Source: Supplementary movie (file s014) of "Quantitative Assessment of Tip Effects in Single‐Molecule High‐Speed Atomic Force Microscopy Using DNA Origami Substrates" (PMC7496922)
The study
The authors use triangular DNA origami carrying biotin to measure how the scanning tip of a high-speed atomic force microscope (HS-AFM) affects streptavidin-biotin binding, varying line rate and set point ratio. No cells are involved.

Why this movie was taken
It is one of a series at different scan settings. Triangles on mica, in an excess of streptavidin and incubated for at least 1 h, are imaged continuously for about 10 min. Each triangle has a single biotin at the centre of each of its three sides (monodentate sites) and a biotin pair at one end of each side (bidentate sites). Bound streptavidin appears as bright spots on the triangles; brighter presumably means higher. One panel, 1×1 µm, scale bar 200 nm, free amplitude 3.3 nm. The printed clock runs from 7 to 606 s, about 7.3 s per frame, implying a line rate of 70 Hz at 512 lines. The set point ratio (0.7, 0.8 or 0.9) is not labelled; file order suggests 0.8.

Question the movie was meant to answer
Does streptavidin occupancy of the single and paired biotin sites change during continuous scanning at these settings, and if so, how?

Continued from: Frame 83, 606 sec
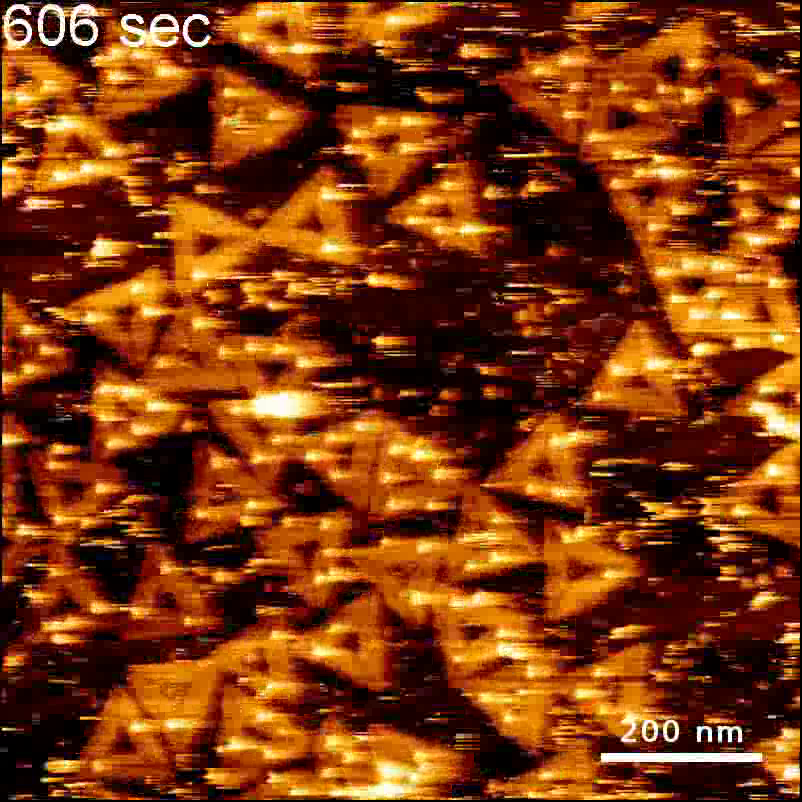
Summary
Divalent cations probably bridge each DNA origami triangle to mica, while biotins on its sides hold tetrameric streptavidin. The bond lasts about ten days in bulk solution (PMC11475364), so the test is whether the tip empties sites faster than free protein refills them. Here it seems to at single biotins and hardly at pairs. On 23 triangles scored site by site, single occupancy falls from 37 of 69 at 21 s to 25 at 292 s, then hovers at 26–31 as proteins leave and rebind; paired occupancy goes only from 53 to 49. The triangle right of the central gap is stripped stepwise between 168 and 277 s, turns by 15–20° at 292–307 s, and regains single sites from 328 s. An origami carrying six streptavidins is captured at 285–292 s. Several triangles turn by 10–30° with protein attached, and one at the right edge swings by about 20° and returns by 584 s. Loose protein comes and goes throughout.

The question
Occupancy does change, and differently at the two kinds of site. An occupied single site loses its protein about 0.22 times per minute, a paired one about 0.04 times (95% ranges 0.16–0.30 and 0.02–0.06). Single sites show 63 losses and 54 gains in ten minutes, paired ones 18 and 12. Emptied single sites that refill do so typically after about 95 s, so net decline understates turnover, and exchange within one 7 s scan is missed. The early fall in single occupancy is clear, but the later partial recovery leaves the end-point decline uncertain; the small paired decline is within error. The rates far exceed bulk unbinding, which points to the tip. So do two slower movies of the series: single occupancy goes from 0.73 to about 0.65 at 17.7 s per frame, and stays near 0.9 at 25.6 s, though on only seven triangles. Their settings are unlabelled, as is the set point here, so the cause is inferred. In another high-speed study, single-biotin sites lost about 40% of their streptavidin and paired sites at most 10% (PMC11475364).

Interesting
First, six of the 23 scored triangles show the mirror-image pattern, so they lie other face up. They hold almost no streptavidin at single sites (about 0.1 occupied) but are well filled at pairs. Single biotins may then point toward the mica and be hard to reach. The newcomer is also mirrored, yet arrived with all its single sites filled, lost two and regained neither, which fits protein bound in solution that cannot be replaced on mica. My confidence in the pattern is fair, in the explanation low. Adding streptavidin before and after adsorption would test it.

Second, regains at single sites bunch between 350 and 372 s on scattered triangles. A drift to gentler tapping or a change in free protein could do this. Recording tip amplitude alongside would tell.

Third, the stripped triangle regained two single sites but no clear full-height signal at its paired ones, apart from a weaker spot near one corner. The tip may have pulled out the biotinylated strands there along with the protein. My confidence is low; fresh biotinylated strands, or fluorescent ones, would reveal missing staples.

Fourth, triangles pivot while keeping streptavidin, and the slit between two packed neighbours opened by 409 s, blurred at 489 s and was visible again by about 560 s. Cation bridges probably break and re-form in groups. Comparing continuous with intermittent scanning would separate thermal from tip-driven turning.

